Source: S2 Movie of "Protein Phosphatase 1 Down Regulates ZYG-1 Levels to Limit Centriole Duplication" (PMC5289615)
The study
The authors use early C. elegans embryos to study how centriole duplication is controlled. They work with mutants and RNAi affecting ZYG-1 (the worm homolog of the kinase Plk4), protein phosphatase 1 and its regulators, and follow centrosomes and spindles through the first cell divisions.

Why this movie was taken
It shows an embryo carrying only the temperature-sensitive zyg-1(it25) mutation, for comparison with a wild-type embryo (S1 Movie) and a zyg-1(it25); szy-2(bs4) double mutant (S3 Movie). The related experiments used 24°C, the non-permissive temperature; the temperature for this file is not stated separately. GFP::SPD-2 (green) marks centrosomes: SPD-2 is a component of centrioles and of the surrounding pericentriolar material. mCherry::histone (red) marks chromosomes/DNA. Single panel, one embryo, 58 frames; live imaging in the study was by spinning disk confocal microscopy. Frame interval, scale and embryo orientation are not given, and no clock is printed on the frames shown.

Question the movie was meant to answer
In a zyg-1(it25) embryo, how many centrosomes are present in each cell through the first divisions, and what form does the spindle take?

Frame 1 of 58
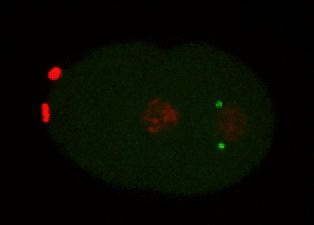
This is a one-cell C. elegans embryo in first prophase, before its parental genomes have met. The oocyte provides a pronucleus and nearly all the cytoplasm, while the sperm provides the other pronucleus and the only centriole pair. The two compact mCherry::histone bodies at one end are polar bodies, the products of oocyte meiosis, and they mark the anterior. The oocyte pronucleus has reached mid-embryo on its way toward the sperm pronucleus near the posterior. Its chromatin is already in condensing threads, whereas the paternal chromatin is fainter and more diffuse. The shallow cortical notch is probably the pseudocleavage furrow, made by transient actomyosin contraction as the embryo polarizes.

Two GFP::SPD-2 foci flank the sperm pronucleus on its anterior-facing side, so the paternal centrioles have separated and each has recruited pericentriolar material. Normally each centriole also templates one daughter in this cycle, a step that needs ZYG-1, so that both daughter cells inherit a pair. Losing maternal ZYG-1 should spare the first bipolar spindle, because sperm centrioles are made beforehand, but leave each daughter with one centriole and a monopolar spindle. Two centrosomes now therefore say nothing about duplication: each spot could hold one centriole or two, and the test comes at the two-cell stage.

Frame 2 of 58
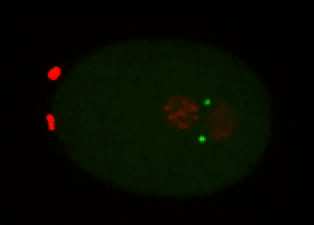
The two pronuclei are being drawn together by the sperm-derived microtubule asters and now almost touch in the posterior half. The oocyte pronucleus has covered most of the remaining gap, while the sperm pronucleus and its two centrosomes have shifted a shorter way toward the anterior. In other C. elegans work, dynein on the oocyte pronuclear envelope walks along astral microtubules toward the centrosomes, and pulling on the asters moves the sperm complex toward the centre; both probably operate here. The two GFP::SPD-2 foci now sit on either side of the narrowing space between the pronuclei, so both centrosomes are well placed to engage both nuclei and form a bipolar first spindle.

The cortical notch has gone and the embryo outline is smooth, which supports its having been the pseudocleavage furrow, relaxing as pronuclei meet. Maternal chromatin remains more visibly condensed than paternal. The centrosome count is still two, so duplication remains untested.

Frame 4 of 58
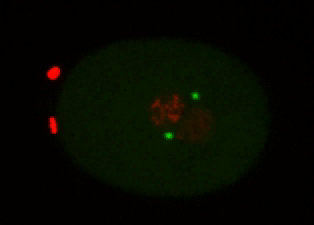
The joined pronuclei and their centrosomes are moving together toward the embryo's centre and have started to rotate. The pronuclei are now in contact, and the whole complex has shifted anteriorly. The line through the two centrosomes, nearly perpendicular to the long axis before, has tilted by roughly 25 degrees, with one centrosome leading anteriorly and the pronuclear pair turning with it. In other C. elegans work, dynein pulling on astral microtubules, from the cortex and in the cytoplasm, drives centration and rotation. This will align the spindle with the anterior-posterior axis, and both asters appear able to bear that load here.

The GFP::SPD-2 foci look slightly larger, consistent with pericentriolar material accumulating before mitosis, and they lie somewhat farther apart. Maternal chromosomes remain distinct threads, whereas paternal chromatin is still diffuse, so the embryo is still in prophase. Neither centrosome's function nor its growth shows whether its centriole has duplicated.

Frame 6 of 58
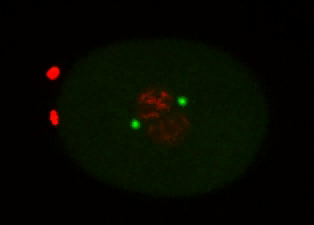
The centrosome-pronuclear complex has reached the middle of the embryo and has completed much of its rotation, so the future spindle axis is close to the anterior-posterior axis. The line between the centrosomes now lies only about 25 degrees off that axis, compared with about 55 degrees at frame 4. Most of the turn comes from the anterior centrosome, which swung forward much farther than its partner moved, while the pronuclei came to lie almost side by side across the embryo. Astral pulling probably drives this, with the leading aster winning toward the anterior.

Paternal chromatin is now condensing too, with faint clumps and threads replacing its even haze, although it still lags the maternal chromosomes. Both GFP::SPD-2 foci are larger and rounder, and similar to each other, so the two centrosomes are maturing in parallel. The zyg-1(it25) mutation has not visibly impaired this recruitment, which fits a ZYG-1 role in building new centrioles rather than in maturing existing centrosomes. Duplication itself remains untested.

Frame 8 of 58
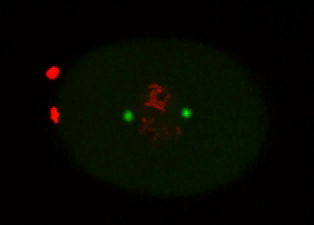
The embryo is passing from prophase into prometaphase, with both nuclear envelopes probably becoming permeable as the bipolar spindle starts to form. The maternal chromosomes were separate rods one frame earlier and have now gathered into a tight cluster, while the diffuse histone haze around them has faded. Such loss of free nuclear histone usually accompanies nuclear envelope breakdown, which would give spindle microtubules access to the chromosomes and could explain the clustering. The paternal chromatin has also resolved into clumps with less haze. The two parental sets remain apart on opposite sides of the spindle axis, as expected before they congress onto a common plate.

Rotation is essentially complete: the centrosome axis is within a few degrees of the anterior-posterior axis. The centrosomes have also moved about 10% farther apart, and their GFP::SPD-2 foci remain similar in size. One focus at each pole fits bipolar assembly by the paternal centrioles, but does not yet test ZYG-1-dependent duplication.

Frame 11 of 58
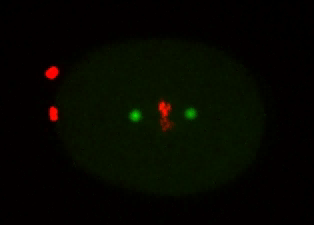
The bipolar spindle has gathered both parental chromosome sets between the poles and is still compacting them toward a plate, so the embryo is in late prometaphase. The diffuse histone haze, already reduced at frame 8, was down to about a third of its prophase level in both parental nuclei by frame 9, so envelope breakdown most likely came at frames 8–9. At frame 9 the maternal chromosomes were again separate threads, showing that their frame 8 cluster was not lasting. At frame 10 they collapsed toward the midplane with two arms still trailing poleward, and the paternal set followed a frame later. Kinetochore microtubules from both poles probably drove this. The parental sets still occupy separate halves of the group, and the paternal half carries about half as much mCherry::histone.

Since frame 8 the centrosomes have drawn about 5% closer, consistent with inward tension from attached chromosomes, and the spindle shifted slightly posteriorly. Their GFP::SPD-2 foci have grown further, so maturation continues. One focus at each pole supports a working bipolar first spindle but does not test duplication.

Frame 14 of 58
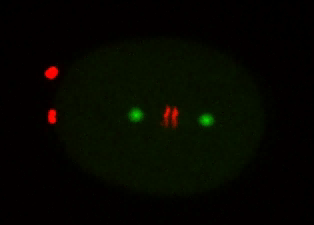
The first spindle has finished aligning the chromosomes and entered anaphase. The chromosomes still formed a bent band at frame 12 and became a thin, straight plate at frame 13, which marks metaphase. By frame 14, two parallel chromatid plates have separated, probably after separase cut cohesin. Each plate keeps a brighter, presumably maternal, part and a fainter, paternal part, as expected if each daughter receives both parental genomes.

The poles have moved about 27% farther apart, mostly before the chromatids split. The anterior centrosome barely shifted, while the posterior one moved toward its cortex and swung sideways between frames 13 and 14. Stronger posterior pulling, which in other C. elegans work comes from cortical GPR-1/2–LIN-5–dynein, probably explains this and sets up an unequal division.

The GFP::SPD-2 foci have enlarged further, one per pole. The first division is bipolar despite zyg-1(it25), but duplication remains untested.

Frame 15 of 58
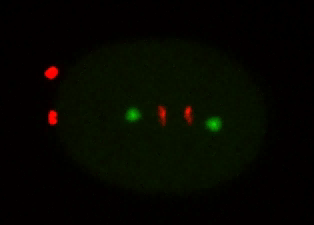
The first spindle is in mid-anaphase and is segregating the chromosomes fast: the gap between the sister plates has more than tripled in one frame, with no lagging chromatin between them. A little over half of this gain matches spindle elongation, as the poles moved about 15% farther apart. The rest comes from each plate ending up closer to its pole, more so on the posterior side. In other C. elegans work, cortical pulling on the asters drives much of this elongation, while midzone microtubules help push the sister sets apart.

The posterior centrosome travelled about three times as far as the anterior one and moved further sideways, tilting the spindle slightly. This supports the stronger posterior pull proposed earlier, and the sideways motion may be the start of anaphase rocking.

Each pole still has one GFP::SPD-2 focus of similar size, so each daughter should inherit one centrosome. Whether it holds one centriole or two cannot be resolved.

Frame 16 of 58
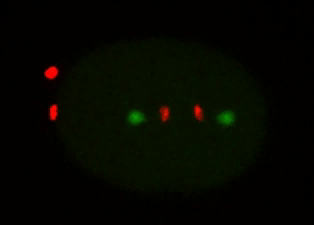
The spindle is now in anaphase B: it keeps pulling the sister chromosome sets apart by elongating, with no sign that they are still moving closer to their poles. The poles are about 11% farther apart and the chromatin gap is about a quarter wider. Neither set has come closer to its centrosome, and the posterior set lies slightly farther away. The posterior centrosome accounts for all the elongation, while the anterior one drifted slightly inward, so the whole spindle has shifted posteriorly, toward an unequal division.

The posterior centrosome also swung back across the axis, while the anterior one moved the opposite way. This reversal supports the rocking suggested at frame 15, probably from cortical force generators alternately capturing and releasing astral microtubules.

Each chromosome set is shorter and thicker, suggesting compaction. The GFP::SPD-2 foci look dimmer and more spread along the spindle axis, perhaps as pericentriolar material begins to loosen, though defocus could contribute. Each pole still shows one focus, so duplication remains untested.

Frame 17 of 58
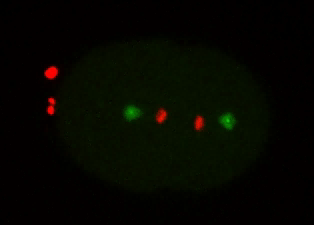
The first spindle is finishing anaphase B: it is still separating the sister chromosome sets, but more slowly. The poles moved about 6% farther apart, against 11% in the previous interval, and each set kept its distance from its centrosome, so elongation accounts for the wider chromatin gap. The anterior centrosome now contributes most of that movement. The poles also moved in opposite sideways directions, tilting the spindle about 5 degrees, which fits continued rocking. Shallow indentations near the level of the midzone may be the start of the cytokinetic furrow.

The posterior centrosome now shows a sharp GFP::SPD-2 point inside a dimmer, irregular cloud, and the anterior one has a fainter bright core. Centriolar SPD-2 is probably becoming visible as pericentriolar material thins, which supports the loosening suggested at frame 16, although focus may contribute. A single point could be one centriole or an unresolved pair, so duplication remains untested.

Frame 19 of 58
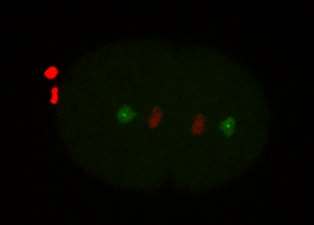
The embryo is moving from anaphase into telophase: the spindle is elongating only slowly, the chromosomes are decondensing and the cell is beginning to cleave. The poles separated about 8% over two frames, almost entirely through anterior centrosome movement, while each chromosome set kept nearly the same distance from its pole. Each set has become larger, paler and softer-edged, as expected when mitotic phosphorylations are reversed and nuclei begin to reform. The cytokinetic furrow has deepened from both sides between the sets, supporting the frame 17 suggestion. It lies slightly posterior of mid-embryo, so the anterior daughter, AB, should be larger than P1.

Both centrosomes now show one sharp GFP::SPD-2 point in a fading cloud, strengthening the case for pericentriolar material loss around centrioles. The clouds are also becoming angular, perhaps because microtubule pulling deforms the weakening material. One point per pole fits failed duplication, but closely paired centrioles could look the same; whether either point splits will be more informative.

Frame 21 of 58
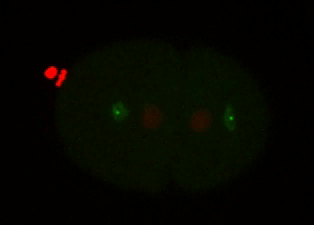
Both daughter nuclei are reforming while mitotic centrosomes come apart. The chromosome sets have expanded from narrow bars into pale, round nuclei, so chromatin is decondensing and probably enclosed by new envelopes. The centrosomes still moved about 10% farther apart, mainly through anterior movement that also carried that centrosome away from its nucleus, so pulling continues after chromosome segregation.

The posterior GFP::SPD-2 cloud has flattened into a plate across the spindle axis, and the anterior one is patchy with dim gaps. In other C. elegans work, PP2A weakens the pericentriolar material and cortical pulling tears it outward, which fits both shapes. Each bright point now sits off-centre, on the pole-facing side of its cloud. Neither has split, so duplication remains unresolved.

One polar body slid along the embryo surface toward the other, stationary one. The moving body is probably attached to the embryo, carried by cortical flow or embryo rotation during cytokinesis. Furrow completion cannot be judged without a membrane marker.

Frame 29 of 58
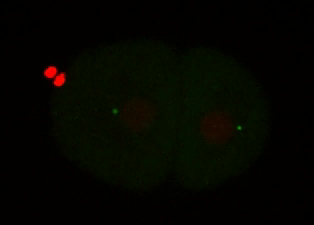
The embryo has entered interphase of the two-cell stage, and each cell carries one visible centrosome. The pericentriolar clouds finished dispersing, first in P1 and then in AB, leaving one compact GFP::SPD-2 focus per cell, probably the centriole with little surrounding material. Each nucleus has grown to roughly one and a half times its earlier diameter while its histone signal paled, as expected for decondensed chromatin in an importing nucleus.

Each nucleus and its centrosome have drawn together until the focus lies almost at the nuclear edge. In other C. elegans work, ZYG-12 and dynein at the nuclear envelope make this connection. The deeper indentations and faint boundary suggest cleavage into a larger AB and smaller P1.

In wild-type embryos, paired centrioles usually disengage around this time and form two centrosomes that move apart around the nucleus. Neither focus has lastingly split here, and a faint speck in P1 did not persist. This strengthens the case for failed duplication, but delayed separation remains possible until mitosis shows one pole or two.

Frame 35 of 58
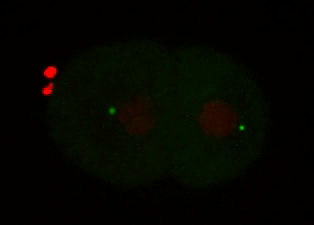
Both cells are progressing through interphase toward their second mitosis with a single visible centrosome each, and AB appears to be entering prophase first. AB's GFP::SPD-2 focus became larger and brighter, mostly by frame 33, so its centrosome is probably rebuilding pericentriolar material. Its chromatin has turned slightly mottled in the last two frames, which would fit early condensation. P1's focus fluctuates in brightness but remains compact, and its histone signal is stronger yet still fairly even. In wild-type embryos AB also divides before P1, so this timing difference is expected.

Each focus stays close to its nucleus, on the side facing away from the other cell, although P1's nucleus has shifted so that its centrosome now sits obliquely. By this stage, wild-type cells usually have two centrosomes spreading around the nucleus. AB's focus briefly looked double at frame 32, but no second centrosome moved away. Maturation beginning without separation further favours failed duplication, while spindle assembly remains the decisive test.

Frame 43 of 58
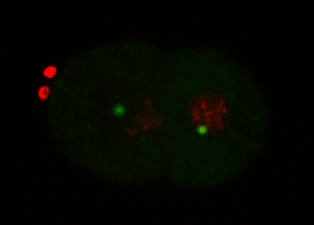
AB has entered prometaphase around a single visible centrosome, apparently building a monopolar spindle. Its chromatin condensed gradually into threads by frame 42. One frame later the round histone haze was largely lost and the chromosomes lay in a loose, broken arc facing the centrosome, so the nuclear envelope has probably broken down. With no opposing pole, microtubules from one aster would capture chromosomes and also hold them off, leaving them around it instead of on a plate. AB's GFP::SPD-2 focus became at least half again as wide, so maturation continues without duplication.

P1 lags, still in prophase, with condensed threads inside a rounded nuclear outline. Its focus also enlarged, then appeared about a quarter-turn around the nucleus, from the posterior to the lateral side just past midway, moving about an eighth of the embryo's length between frames 42 and 43. Nothing above cytoplasmic signal remained where it had been. Unbalanced pulling on a lone aster could explain this, but a second centrosome entering focus as the first left cannot be excluded. A faint GFP::SPD-2 speck beside P1's nucleus at frames 38–42, only a tenth to a fifth as strong as the centrosome, did not grow or mature. AB now gives the strongest evidence so far of failed duplication.

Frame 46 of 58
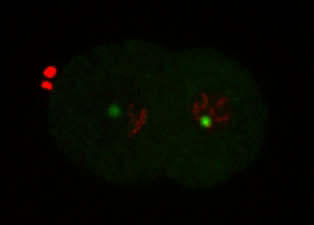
AB is holding its chromosomes on one side of its single centrosome, as expected for a monopolar spindle. The loose arc tightened into a narrow, curved band by frames 44–45, standing off from the GFP::SPD-2 focus, with no focus beyond it. One aster probably captures chromosomes while its microtubules and chromokinesins keep them at a distance. By frame 46 a fainter strand lies nearer the centrosome; this could be a curved chromosome shell seen obliquely or early loss of sister cohesion, and one frame cannot distinguish them.

P1 is now entering prometaphase: between frames 45 and 46 its nuclear histone haze fell by roughly half, probably marking envelope breakdown, and condensed chromosomes lie scattered around one enlarging, brighter focus. At frames 44–45 that focus already lay well inside the still full-sized nuclear outline, so the centrosome probably sat above or below the nucleus, and the images seem to take in more than one depth. It shifted in small steps without a partner appearing, which favours a single wandering centrosome over the second one considered at frame 43, although one hidden out of focus remains possible. Both cells now point to failed duplication.

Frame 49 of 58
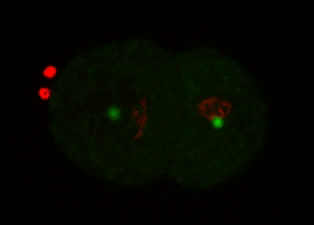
Both cells are now in mitosis around a single visible centrosome. AB is holding its monopolar arrangement: the chromosomes still form a curved band, as far from the GFP::SPD-2 focus as before, with no second pole beyond it. The inner strand merged into the band at frame 47 and an inner clump reappeared at frames 48–49, so the frame 46 strand is better explained by a changing view of a chromosome shell than by sister separation. AB shows no anaphase six frames after probable envelope breakdown, against about five frames from breakdown to anaphase in the first division, so a delay is only beginning to show. In other C. elegans work, monopolar spindles made by removing ZYG-1 activate the spindle checkpoint in both AB and P1 (PMC13104992), which may be happening here.

P1's scattered chromosomes have drawn into a compact loop on one side of its centrosome, which shifted slightly posteriorly and now sits at the loop's edge. One aster has probably begun gathering them without an opposing pull, strengthening the case that centriole duplication failed in both lineages.

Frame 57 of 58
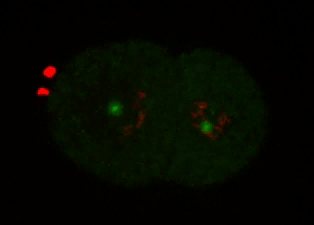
Both cells remain in mitosis with one visible centrosome and have made neither a bipolar spindle nor an anaphase with two separating sets. AB still holds its chromosomes at a similar distance from the centrosome, but from about frame 53 the band broke into clumps along an arc curving around it. Uneven attachment, partial loss of cohesion or a changing view of the shell could explain this. Its GFP::SPD-2 focus now has a bright core in a broader halo, perhaps early pericentriolar loosening toward mitotic exit, but the chromosomes show no clear decondensation.

P1's compact loop opened by frame 52, and its chromosomes now lie in clumps on several sides of the centrosome, probably a monopolar array seen nearer end-on. Its centrosome moved posteriorly by about a tenth of the embryo's length at frame 54, onto a chromosome clump already lying there, and was back by frame 55, as unbalanced forces on a lone aster could cause. It left no focus behind, and AB's centrosome stayed equally bright at that moment, so a simple change of focal plane is a poor explanation. Only faint specks appear elsewhere, so a bipolar first division followed by two monopolar spindles best fits failed centriole duplication, although a centrosome outside the focal plane cannot be formally excluded.

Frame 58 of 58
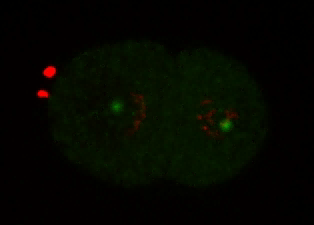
Both cells end the movie still in mitosis, each with one visible centrosome and no bipolar spindle or anaphase. P1's centrosome jumped posteriorly by nearly a tenth of the embryo's length in one frame, repeating its frame 54 excursion. Its chromosomes followed little, so most clumps now lie anterior to it, with one still beside it. A lone aster has no opposing pole to balance cortical pulling, which probably explains the jump. Two centrosomes alternating in focus could look similar, but the lack of a metaphase plate argues against a working second pole.

AB's clumps again form a nearly continuous curved band facing its centrosome, so the break-up in the frame 57 note was more likely a changing view of the chromosome shell than cohesion loss. AB's GFP::SPD-2 focus is dimmer, from pericentriolar loosening or focus.

Overall, a bipolar first spindle followed by one centrosome and an apparently monopolar spindle in each daughter best fits failed ZYG-1-dependent duplication.

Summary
The sperm supplies the embryo's centrioles. Each centriole organises pericentriolar material and a microtubule aster, and must template a daughter through ZYG-1 if the next cell is to inherit a pair. Two sperm-derived centrosomes flanked the paternal pronucleus at frame 1, and the pronuclei had joined by frame 4. The complex then centred and rotated, and both envelopes probably broke down at frames 8–9, when diffuse nuclear histone was lost. A bipolar spindle aligned both parental chromosome sets by frame 13 and separated them from frame 14, while stronger posterior pulling probably displaced it. By frame 17 pericentriolar material was loosening around a sharp GFP::SPD-2 point, and cleavage made a larger AB and a smaller P1 during frames 19–29.

Each daughter entered interphase with one visible centrosome, which matured without a partner. AB entered prometaphase at frame 43 and P1 at about frame 46. Chromosomes gathered in an arc facing AB's centrosome and in clumps around P1's. Neither cell reached anaphase by frame 58. The frame interval is unknown.

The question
The one-cell embryo has two centrosomes and builds a bipolar spindle (frames 1–14; bipolarity is clear at frame 11). Each daughter then shows one centrosome, from frame 29 to the end, and an apparently monopolar spindle (AB from frame 43, P1 from about frame 46, both at frame 58). The movie answers clearly for visible centrosome number and first-spindle form. For the second spindles the answer is strong but indirect: microtubules are unlabelled, and a centrosome outside the focal plane cannot be formally excluded, especially in P1, where a faint speck beside the nucleus at frames 38–42 never matured. In the companion movies, with labelled tubulin, the wild-type embryo (S1) and the zyg-1(it25); szy-2(bs4) double mutant (S3) both show two asters per cell and bipolar spindles at the two-cell stage. Failed ZYG-1-dependent duplication is the best explanation, as reported for zyg-1(it25) at 24°C in other work (PMC4777132), although centrioles are not resolved here.

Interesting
1. AB remains in mitosis for about 15 frames and P1 for about 12 after probable envelope breakdown, against about five from breakdown to anaphase in the first division. In S3, AB and P1 also take about five frames, though the intervals of the two files may differ. Spindle checkpoint signalling, which zyg-1 loss activates in both cells (PMC13104992), could cause this delay. I am fairly sure of the delay if the frame interval is constant, but not of its cause. Depleting MDF-1 or MDF-2 should shorten it, with a timed envelope marker.

2. P1's centrosome moves posteriorly by about a tenth of the embryo's length at frames 54 and 58, and was back in between by frame 55, while its chromosomes hardly followed. Polarised cortical pulling on an unopposed aster may explain this. Two centrosomes alternating in focus would look similar, but no focus was left at the vacated position and AB's centrosome stayed equally bright at frame 54. My confidence is moderate that one centrosome moved and low for the cause. Z-stacks with labelled microtubules, with and without GPR-1/2 depletion, would decide.

3. Paternal chromatin condenses later, carries about half as much mCherry::histone and stays in its own half of the first plate; the unequal signal persists into frame 14. The genomes may differ in histone loading and remain spatially separate. I am confident of the difference, less of its meaning. Parent-specific histone tags and a DNA dye would separate histone content from DNA compaction.

